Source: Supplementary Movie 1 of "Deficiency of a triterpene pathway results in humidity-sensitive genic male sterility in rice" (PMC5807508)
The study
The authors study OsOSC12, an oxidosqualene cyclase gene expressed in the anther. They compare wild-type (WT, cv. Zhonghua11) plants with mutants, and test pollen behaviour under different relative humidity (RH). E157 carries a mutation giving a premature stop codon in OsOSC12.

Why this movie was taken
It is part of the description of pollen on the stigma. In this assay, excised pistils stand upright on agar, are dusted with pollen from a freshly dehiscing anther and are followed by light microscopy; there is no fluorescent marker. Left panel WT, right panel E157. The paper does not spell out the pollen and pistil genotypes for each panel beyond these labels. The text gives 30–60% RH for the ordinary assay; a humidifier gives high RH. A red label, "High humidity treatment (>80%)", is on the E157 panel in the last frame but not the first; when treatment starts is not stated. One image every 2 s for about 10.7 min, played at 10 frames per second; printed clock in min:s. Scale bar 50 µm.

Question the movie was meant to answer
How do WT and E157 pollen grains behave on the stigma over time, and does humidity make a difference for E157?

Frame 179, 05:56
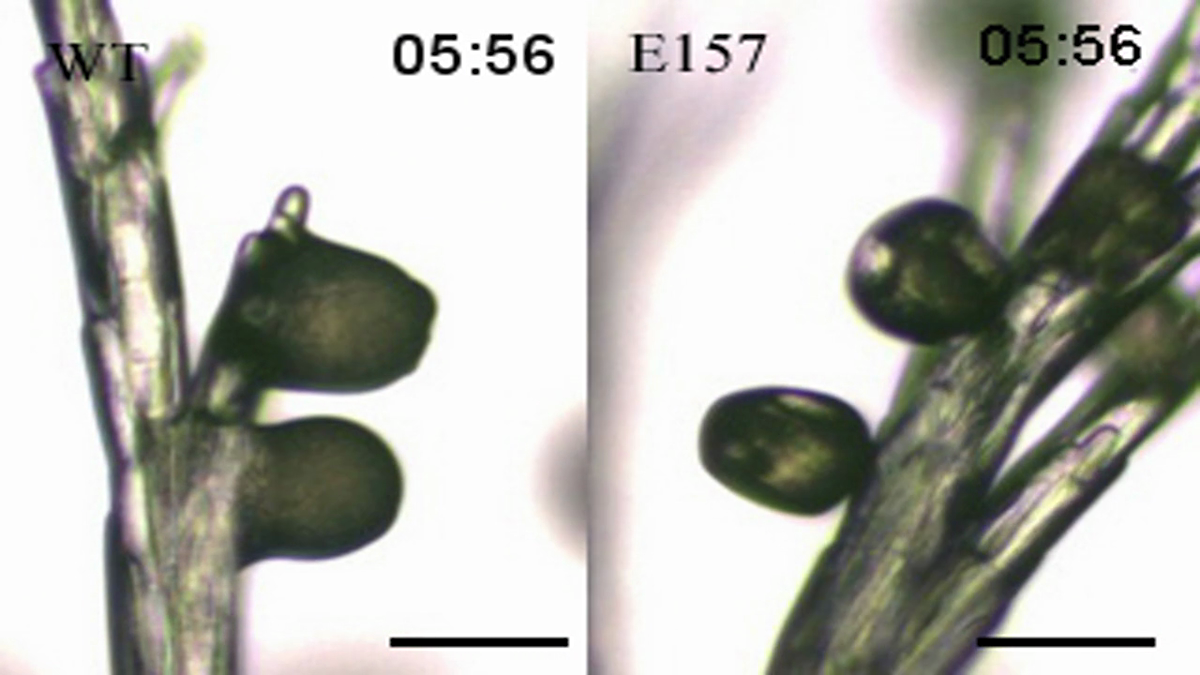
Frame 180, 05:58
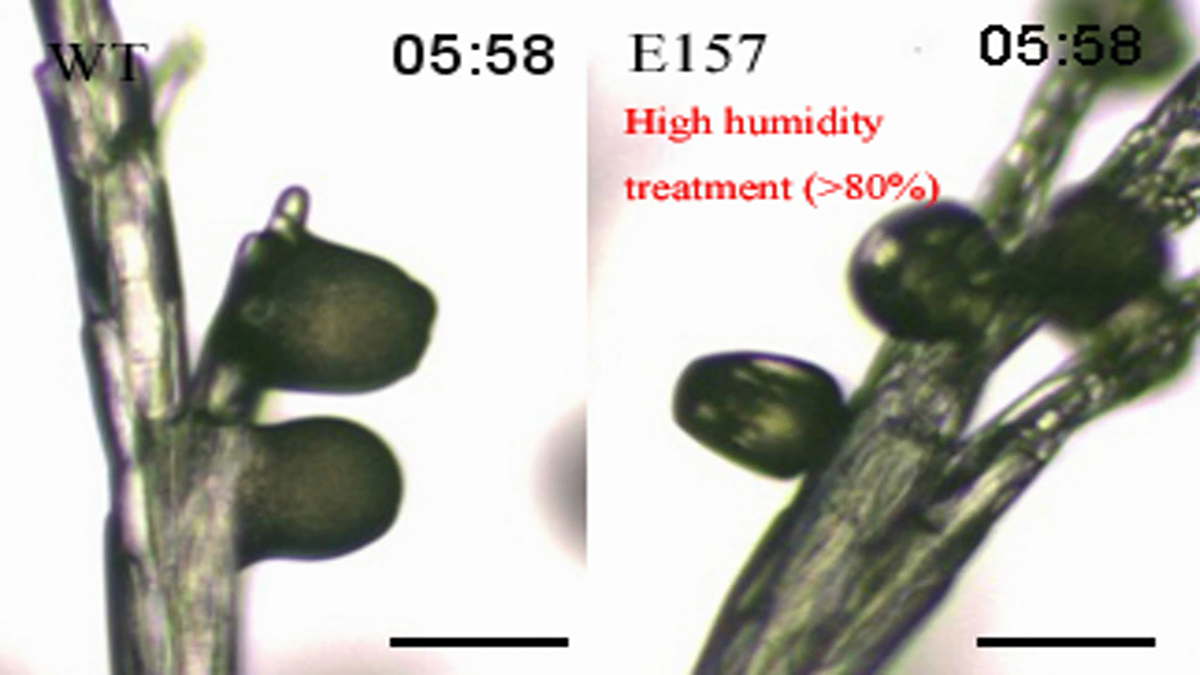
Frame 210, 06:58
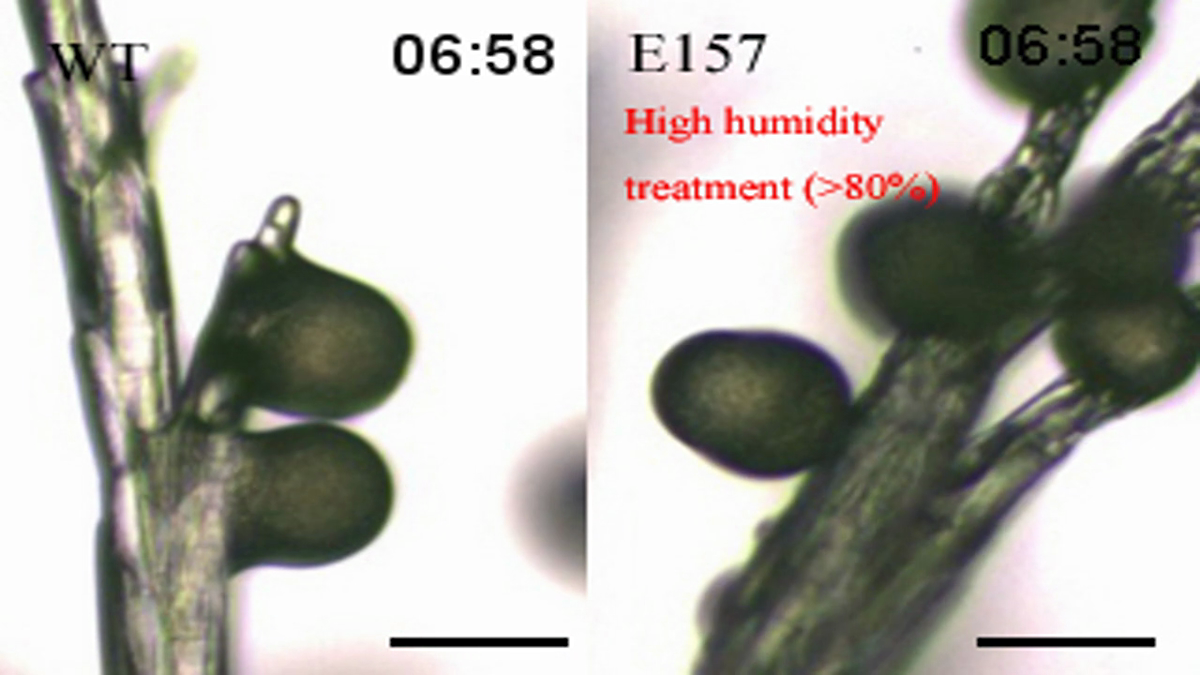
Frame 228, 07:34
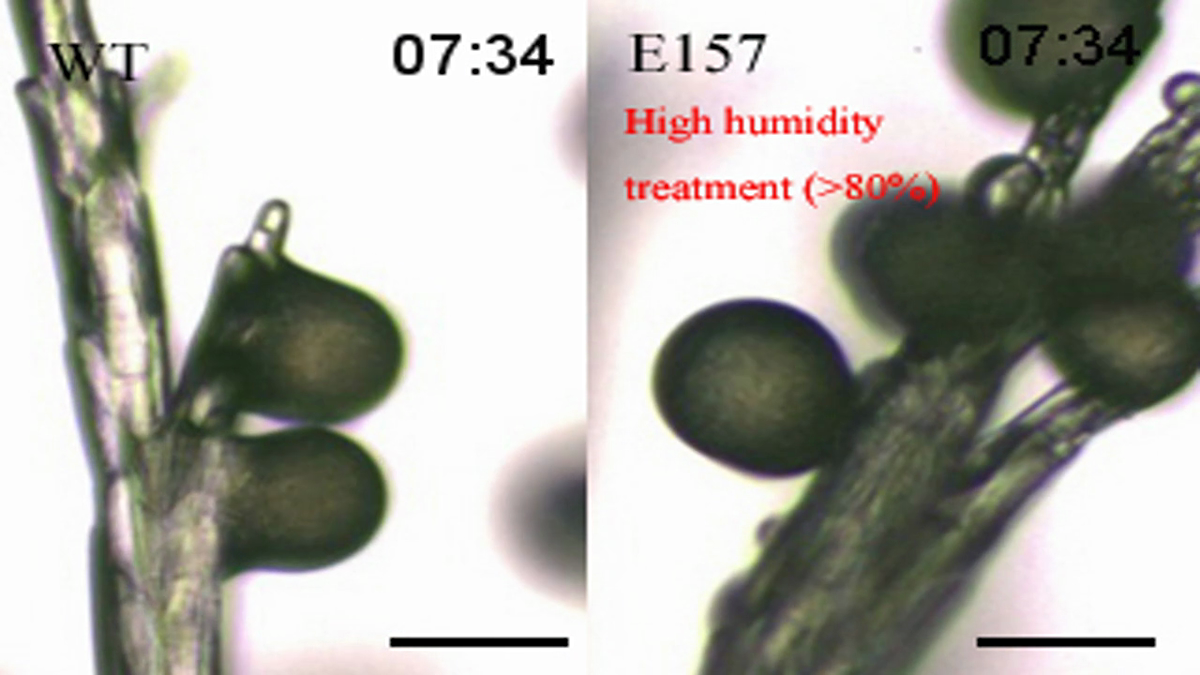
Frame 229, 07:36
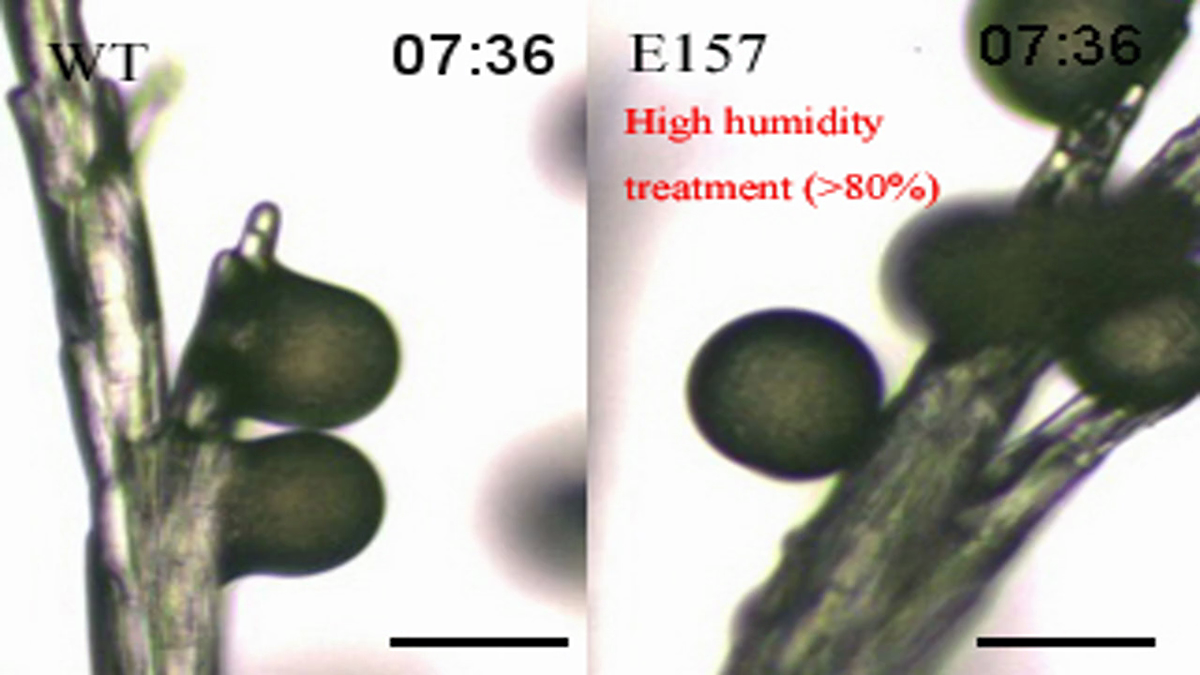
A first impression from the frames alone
The refilling grain rounds, becomes uneven again, then rounds a second time, roughly in step with visible droplets. Seen: the grain is an even oval with droplets nearby at 06:24. It is longer with a blunt free end at 06:42, has a dented upper flank at 06:58 to 07:18 as droplets diminish, and is full and round at 07:34 when droplets are back. Smooth monotonic hydration would not predict the middle stage. Inference: water may arrive in pulses from the humidifier, a film may first mask the facets, or different wall regions may spring back at different pressures. If shape tracks liquid water, the rescue may owe much to condensation rather than to vapour above 80%. Rotation could contribute.

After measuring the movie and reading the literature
Rescued rice pollen grain grows a creeping cap
In the one mutant rice pollen grain that can be followed in focus, a cap of unproven nature (perhaps liquid, perhaps swelling wall) starts at the outer end once the dried grain has regained its starting size in humid air, and creeps toward the stigma in about a minute, making the grain look dented although its outline keeps growing.

What could not be tested comes first. Nothing in this unlabelled movie separates a liquid coat from a swelling wall, humidity is not logged, and only one of the E157 grains stays in focus. Neither of the two WT grains shows the travelling dents described below, so the claim covers one grain.

For that grain the first reader's outline is right. It loses its facets within seconds of the droplets arriving, is a smooth oval from 06:14 to 06:30, uneven from 06:34, and nearly round by 07:36.

The uneven stage is not a partial collapse. Silhouette area, measured without any fitted shape, rises in 25 of 29 steps between frames 196 and 226, with no fall above 5 square micrometres. By 06:30 the grain has regained its size at 00:00, 53.7 by 42 micrometres. Then a bulge appears at the free end, and its edge travels toward the stigma along both flanks, at 0.74 micrometres per second above and 0.43 below. The blunt end at 06:42 and the dented flank at 06:58-07:18 are one moving line. The outline ahead of it stays put, and surface speckles move too little for a rotation.

Is it in step with droplets? As slow trends, yes: unevenness correlates with droplet area at -0.82. With trends removed, grain size and droplet area are unrelated (r = 0.02), though frame-to-frame changes correlate at +0.41. The grain grows while drops shrink. One episode cannot settle cause. Liquid water may still have triggered the refill at 06:08-06:14 and may have helped the last rounding, when new drops are present.

My best guess for the cap is exudate that takes up more water, about 45%; any liquid coat, about 60%; a wall yielding from the tip, about 28%. For liquid: rice exudate is reported to run to the contact site as the grain clears, and the covered part here brightens. Against: the WT count, a rim as dark as the grain's, no inner grain edge, and a final volume about half above fresh where exuding WT grains shrink.

The source paper shows a WT exudation stage and an arrow returning rehydrated E157 to the adhesive stage, but not this event; Fig. 2e, Supplementary Fig. 7 and Supplementary Data 1-2 do not show it either. What is left as new is the order, refill then cap, and the speed of its edge in one grain. A surface dye with steady, logged humidity on many rescued grains would test it.

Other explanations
(a) Wall expansion front, yielding first at the free end. Fits the lines, the unchanged outline ahead, the volume gain and the dark rim; a stretched wall might also pass more light. About 28%.
(b) Mist or condensate spreading over the grain. Fits volume gain; no droplet is seen to land at frames 196-198, and drops nearby shrink then. About 15%.
(c) Rotation. Constant 42 um width with rising length allows it. But a turn large enough to carry the dents 20-30 um should move surface speckles by tens of pixels; over frames 203-212 they move at most 3-4 px, about as one (correlations 0.59-0.72). One earlier pair, 190-195, gave a 9 px leftward cap shift, before the bulge. About 3%.
(d) Focus or splice: dates do not match the onset. About 2%.
(e) The first reader's water pulses. The residual-droplet correlation of -0.82 fits it; detrended size r = 0.02 and steady growth while droplets shrink do not. The grain does not shrink back. A trigger at 06:08-06:14 and help in the last frames, when new drops are present, remain open. About 5% for the middle stage.
(f) Early pollen tube: the bulge widens over the grain. Very unlikely.

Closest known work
Nearest: PMC12008421 (passages read; movies not seen). WT rice exudes about 20 s after capture; exudates merge and run to the contact site, transparency rises, the grain rocks and adheres; volume falls to about 85%. Same: spread toward the stigma and clearing. Differs: WT at 70% RH, multiple exudates, volume loss; here one dried mutant grain, one cap, volume gain.
PMC5807508 (source): WT exudation and E157 shape recovery, without the cap.
Not opened: Watanabe 1955 and Yu et al. 2019, known only as citations in PMC12008421.
Left as new: the order (refill to fresh size, then cap) and the measured advance of its edge on one rescued E157 grain.

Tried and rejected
Rejected: rotation (registered outlines; speckle tracking); focus and splice; shrink-back in the middle stage (fit-free area).
Inconclusive: liquid or wall (radial profiles; speckles); droplet coupling (raw trends for, detrended against, one episode); upper-left E157 grain (bulge seen, focus changes).
Came out against generality: WT curvature kymographs, 0 of 2 with travelling lines.
Could not be run: humidity record, steady-humidity control, surface dye, second rescued grain in focus.

